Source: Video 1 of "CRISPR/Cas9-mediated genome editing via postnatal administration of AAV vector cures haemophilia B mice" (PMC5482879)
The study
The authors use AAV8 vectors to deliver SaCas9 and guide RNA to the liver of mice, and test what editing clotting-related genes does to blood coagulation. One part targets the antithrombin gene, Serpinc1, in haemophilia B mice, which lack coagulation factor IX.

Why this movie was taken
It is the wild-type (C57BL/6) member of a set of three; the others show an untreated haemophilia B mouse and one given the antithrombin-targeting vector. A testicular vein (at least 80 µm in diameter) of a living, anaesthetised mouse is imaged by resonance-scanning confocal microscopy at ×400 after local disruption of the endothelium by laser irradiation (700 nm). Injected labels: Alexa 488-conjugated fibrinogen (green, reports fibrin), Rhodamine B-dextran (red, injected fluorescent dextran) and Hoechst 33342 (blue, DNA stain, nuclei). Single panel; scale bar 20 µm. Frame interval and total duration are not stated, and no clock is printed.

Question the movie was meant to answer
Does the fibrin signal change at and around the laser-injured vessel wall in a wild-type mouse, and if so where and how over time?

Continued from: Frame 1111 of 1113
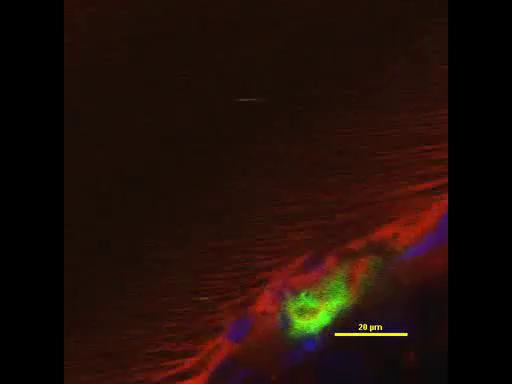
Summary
In a vein, intact endothelium restrains clotting. After injury, exposed tissue factor is known to start thrombin generation, factor IXa amplifies it, and thrombin turns fibrinogen into fibrin, while antithrombin and flow limit the process. This wild-type wall first held only transient fibrin(ogen) bodies: the initial luminal deposit slid downstream and left within ten frames, and a 4 µm body seen by frame 205 was gone by 239. A faint patch in the recess then strengthened, formed a 20 µm band by 424, and filled in place through 583, with slower change to 721. The focal plane drifted during this rise and jumped back at 721–723. The nuclei show that the later view is the same site at its original depth. Fibrin there stayed anchored through 1111 without clear lysis and with little further change. Leukocytes rolled past repeatedly, and probable platelet aggregates came and went. No clock is printed and the frames seem unevenly spaced in time, so rates per second and frame-to-frame speed changes cannot be read.

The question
Yes. In this wild-type mouse, the fibrin(ogen) signal changes from scattered, temporary bodies (frames 1–346) to an anchored deposit within the injured wall; the flowing luminal face never builds lasting fibrin. Comparisons at similar depth show that this is not only a focus effect. At one depth, fibrin(ogen) in the recess is absent at frames 139–163, a thin band at 424 (brighter area about 37 µm²) and nearly solid at 946 (about 215 µm²). At the original depth, it goes from about 8 µm² near frame 346 to over 200 µm² by 724, counting fainter signal too.

The movie answers this clearly for location and persistence, but only partly for kinetics, because focus changes distort the growth curve. In the companion movies, recess signal stays faint in the untreated haemophilia B mouse and builds along the tissue side in the mouse given the antithrombin-targeting vector. That fits factor IX dependence and its correction, but one vein each, with different fields, cannot prove it. Labelled fibrinogen alone does not prove polymerisation.

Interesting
First, fibrin persists in the recess but not in the stream. Slow exchange probably retains thrombin there, behind two wall cells, or tissue factor may be concentrated there. In other laser injuries, fibrin forms in the vessel wall independently of platelets (PMC10231982). I am confident of the pattern and unsure of the cause. A thrombin-activity probe, tissue-factor staining and imposed flow changes, with repeated z-stacks, could separate these explanations.

Second, leukocytes repeatedly roll along the injured wall at about 1–4 µm per frame without clear firm arrest, and one carries two fibrin(ogen) spots between about frames 369 and 405. Activated endothelium or adherent platelets could support rolling, and Mac-1 or attached platelets could hold fibrin(ogen). I am confident of slow transport, less so of the cargo. P-selectin or Mac-1 blockade, with platelet and leukocyte labels, would test this, and an uninjured vein would control for surgery.

Third, the late deposit forms a rim around a dextran-containing core (frames 901 and 1111). It could be fibrin around trapped plasma or a damaged, dextran-permeable cell. The rim is clear, its identity uncertain. Membrane and platelet labels, or electron microscopy of the same site, could tell.

